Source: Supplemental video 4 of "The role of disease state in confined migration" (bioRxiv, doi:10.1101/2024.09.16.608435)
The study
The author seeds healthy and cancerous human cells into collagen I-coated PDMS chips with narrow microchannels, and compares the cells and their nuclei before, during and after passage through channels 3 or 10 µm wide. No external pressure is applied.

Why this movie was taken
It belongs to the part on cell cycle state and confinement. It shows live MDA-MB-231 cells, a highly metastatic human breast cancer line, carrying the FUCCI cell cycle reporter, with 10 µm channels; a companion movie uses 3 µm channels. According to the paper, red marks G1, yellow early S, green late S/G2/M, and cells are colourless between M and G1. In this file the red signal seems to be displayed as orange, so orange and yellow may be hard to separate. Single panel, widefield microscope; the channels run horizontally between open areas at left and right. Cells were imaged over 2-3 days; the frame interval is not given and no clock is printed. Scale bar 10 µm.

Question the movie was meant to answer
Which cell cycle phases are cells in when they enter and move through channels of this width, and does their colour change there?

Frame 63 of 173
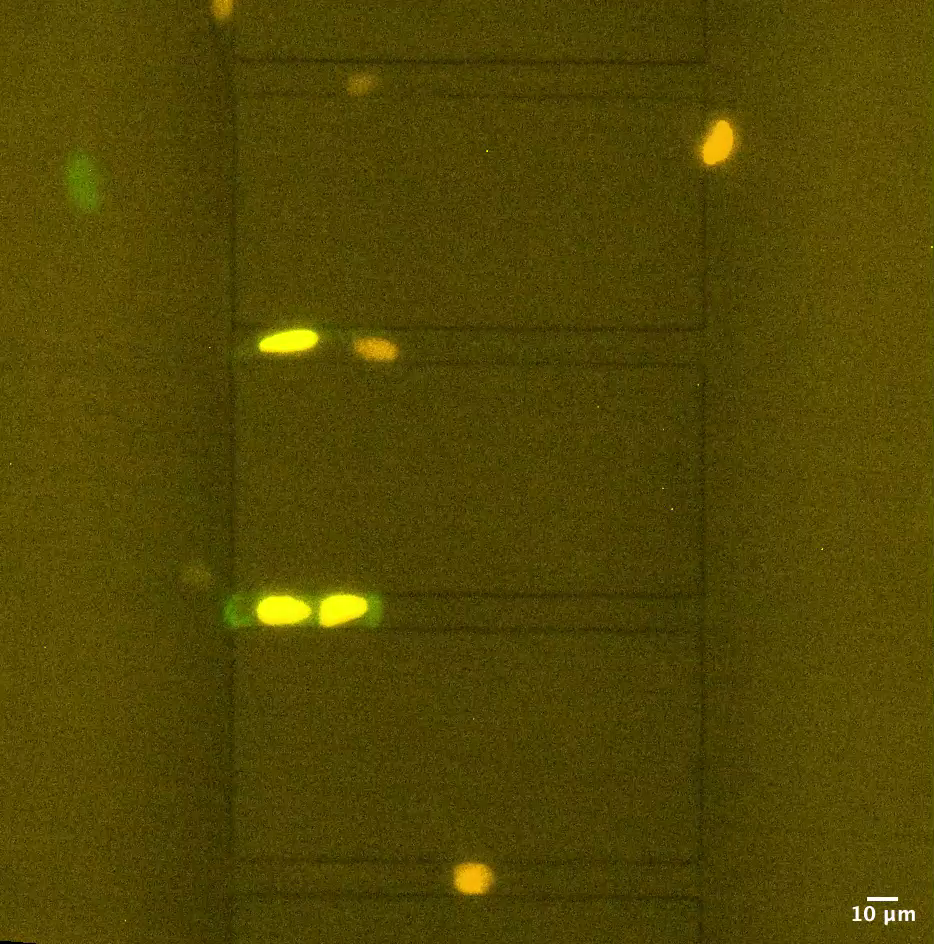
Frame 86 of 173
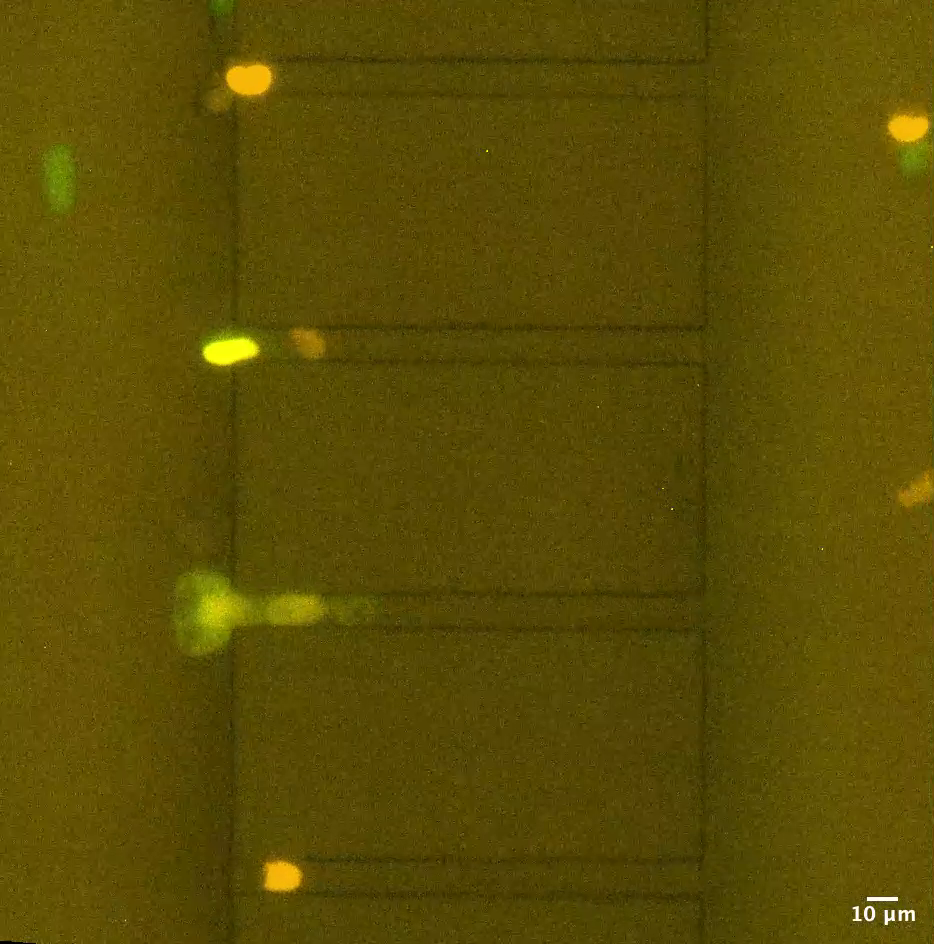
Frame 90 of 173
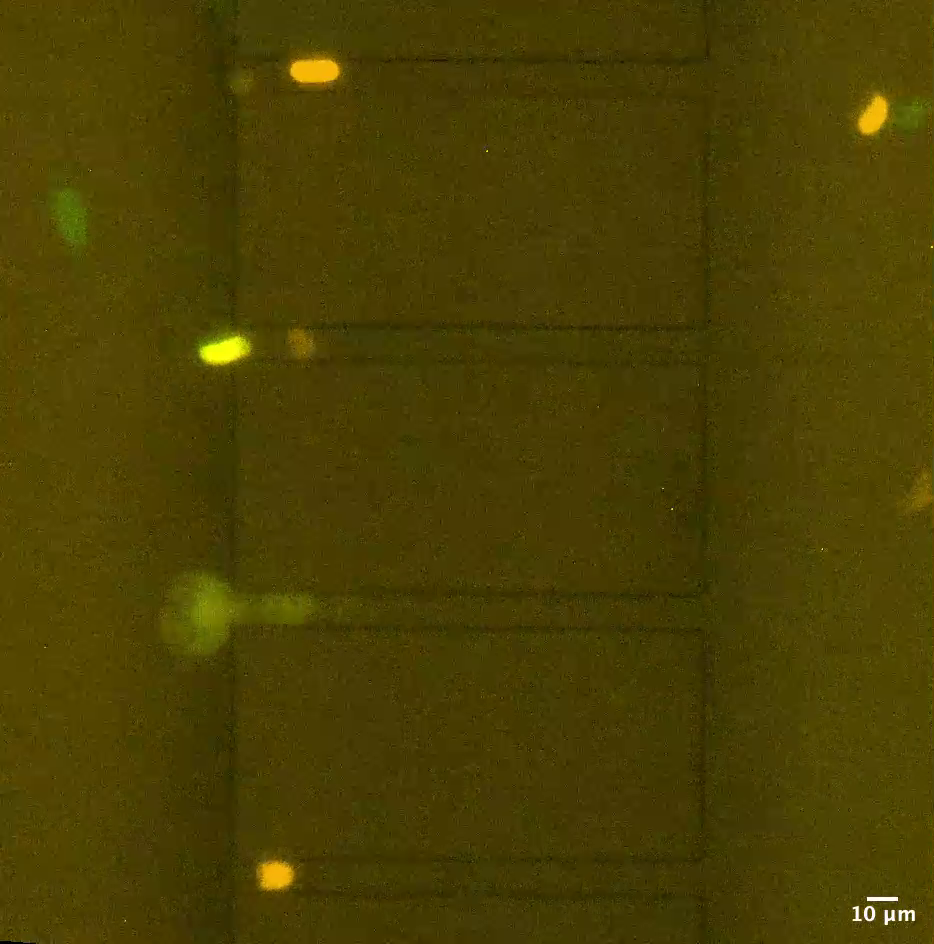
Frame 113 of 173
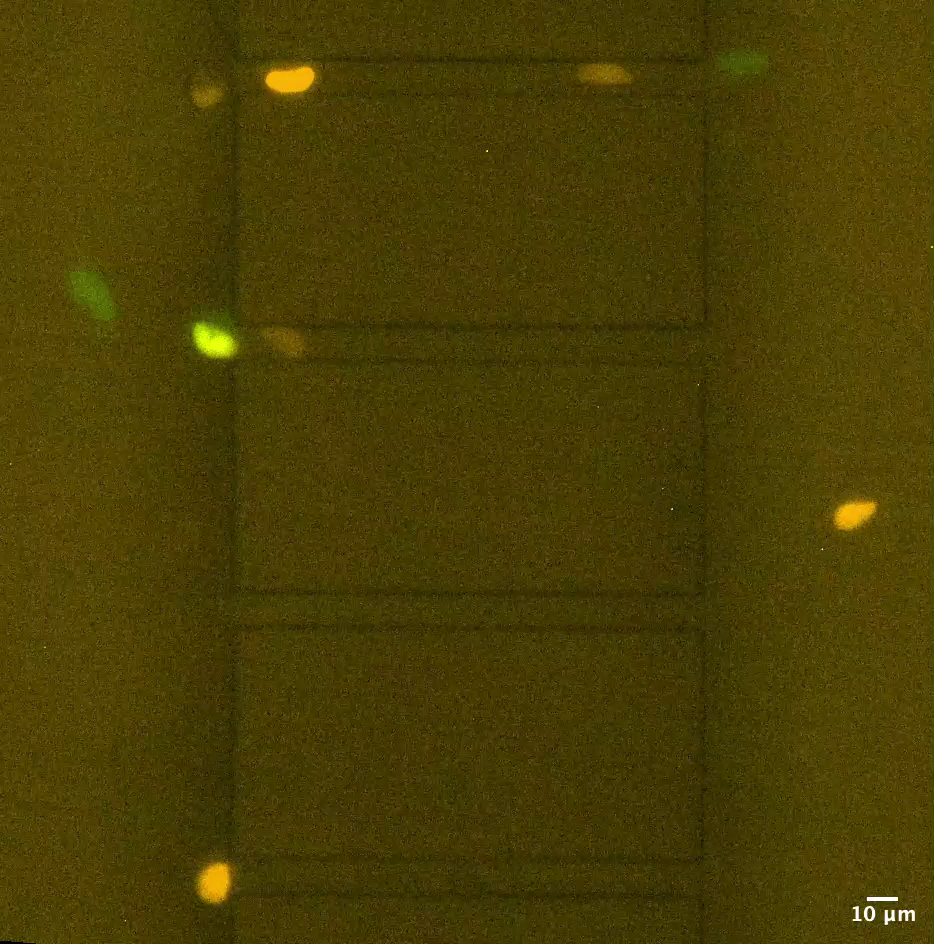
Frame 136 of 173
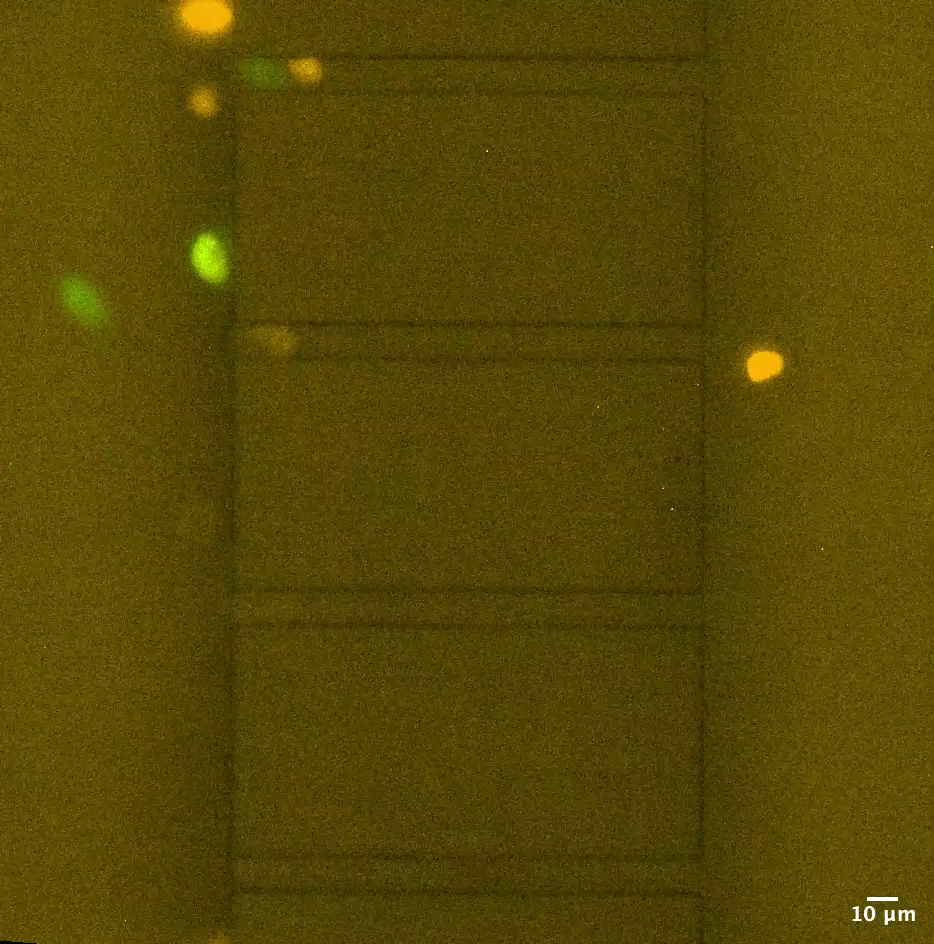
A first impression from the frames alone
A cell stays in the S/G2/M reporter state for about 120 frames without dividing, and no division is seen anywhere. Seen: one Geminin-positive nucleus can be followed in the sampled frames from about frame 50 to 173 without splitting, rounding into a mitotic figure or losing its reporter. It may be the same cell that was there at frame 1. No labelled cell in the field visibly divides. If the frames span the stated 2-3 days evenly, this is well over a day in S/G2/M. Established: a cycling cell degrades the Geminin reporter late in mitosis, and this line normally doubles in roughly one to two days. Inference: the field may be largely arrested or slowed by phototoxicity, low density or reporter load, or this cell may be held in G2. If so, the lack of colour change inside channels says little about confinement, because unconfined cells barely cycle either.

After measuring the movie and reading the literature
Long green phase seen, arrest not shown
One cancer cell keeps its late cell-cycle colour for the last two-thirds of the movie without dividing, but without a frame interval this cannot be told apart from the phase of over a day that the same study reports as average, and one of four cells that could be followed does change phase.

The tests that would decide this cannot be run: the frame interval is not given in anything read, there is no unilluminated control, and one sparse field cannot give a division rate. What follows is therefore limited.

The persistence is real for one cell. A green nucleus enters at the top edge at frame 47 and can be followed as one object to frame 173, with no split and no loss of reporter. Since 51 of 173 frames are near-duplicates, the track holds about 89 of 122 real time points. Whether it is the frame-1 cell is not shown. No labelled cell clearly divides in the unique frames; a yellow two-nucleus cell or pair that spills its reporters and vanishes at frame 97 is more likely death or detachment than mitosis.

The cell is not unchanged. Its peak green roughly doubles after frame 130, its integrated green rises by about half before a small final dip, and it rounds up from frame 150. Channel-line contrast and background are nearly steady and the wall cell's green falls slightly, so a global gain or focus change does not explain this. Such a rise fits a cell advancing through S/G2, but also one held in G2.

Does the field cycle? Of four objects that could be scored, one changes phase: the wall cell goes from yellow to green, red/green 0.93 to 0.14. Three do not: the green cell, the orange bottom-channel cell and the yellow pair. Total arrest is thus contradicted by one cell, but slowing is not. In the companion 3 um movie one cell rounds, fills with green, loses it at once and leaves a faint pair of nuclei, a probable division, while another green cell stays undivided.

The paper offers an ordinary reading. Fig 8A puts the mean green phase near 27.5 h. If the movie spans 2-3 days, the track is 35-52 h, 1.3-1.9 times the mean, and the wall cell's yellow phase is about three times its mean or more; both would favour slowing. If the movie is much shorter, neither is unusual. The spread between single cells is unknown, and Fig 8A may share any light effect. Fig 8C reports colour changes in 10 um channels.

Light-induced delay stays possible: light is reported to hinder mitotic entry, and the laboratory that supplied the line added agents against phototoxicity.

Seen: persistence, rising green, one phase change in four, no clear division. Untested: duration and cause. The nearest result is the paper's own Fig 8A; only a single-cell example is left as new, so interest is low.

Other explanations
(1) Cells in this field slowed, by light, density or reporter load (about 20%). FOR: 3 of 4 objects unchanged; green and yellow stays both longer than the means if the movie lasts 2-3 days; light is reported to inhibit mitotic entry (cited in PMC10620154). AGAINST: interval unknown; Fig 8A comes from imaged cells of the same study, so it may share any light effect and is not a dark control.
(2) This one cell held in G2 (about 15%). FOR: long stay, no mitosis; Geminin can also build up in a held cell. AGAINST: late rise and rounding also fit approach to mitosis.
(3) Total arrest of the field (under 5%). AGAINST: 1 phase change here; 1 probable division in the companion movie, which is a different field.
(4) Late compact nucleus is early death (about 5-10%). FOR: rounding, compaction, integrated green dips at the end. AGAINST: signal stays nuclear.
(5) Cell replacement: rejected for frames 53-173, open for 27-47.
(6) Movie much shorter than 2-3 days: at about 7 min per frame the yellow stay would be average and the green track only about 10 h. Unresolved; it would make both rivals (1) and (2) unnecessary.

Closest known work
Nearest: the source preprint's Fig 8A (opened): same line and setup, mean green phase near 27.5 h; it gives means, not single cells. Left as new: only one single-cell example of unknown real length. PMC5997297 (passages opened): FUCCI-MDA-MB-231 in microchannels, 10 min intervals for 30 h, with additives against phototoxicity; speed and persistence by phase, no long-green cells in the passages read. PMC10620154 (passages opened): light prolongs mitosis, and cited work on light blocking mitotic entry; other cells. PMC4202296 (only the abstract opening seen, a check, not opened): longer green phase as a readout of G2 arrest in irradiated HeLa-Fucci.

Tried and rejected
First tracking script gave no output, rewritten. Automated tracking in Video 3 caught the scale bar and swapped cells; not used as a distribution. Search for large round green objects in Video 3: 10 chain ends, mostly lobed nuclei, overlaps or the changing opening frames; one clear mitosis-like event. Colour tracks of the companion, right-area and top-channel orange cells jumped to neighbours or were lost and were dropped. Calibrating the interval by phase length gave conflicting answers. Literature searches for single-cell phase lengths in this line found nothing useful.

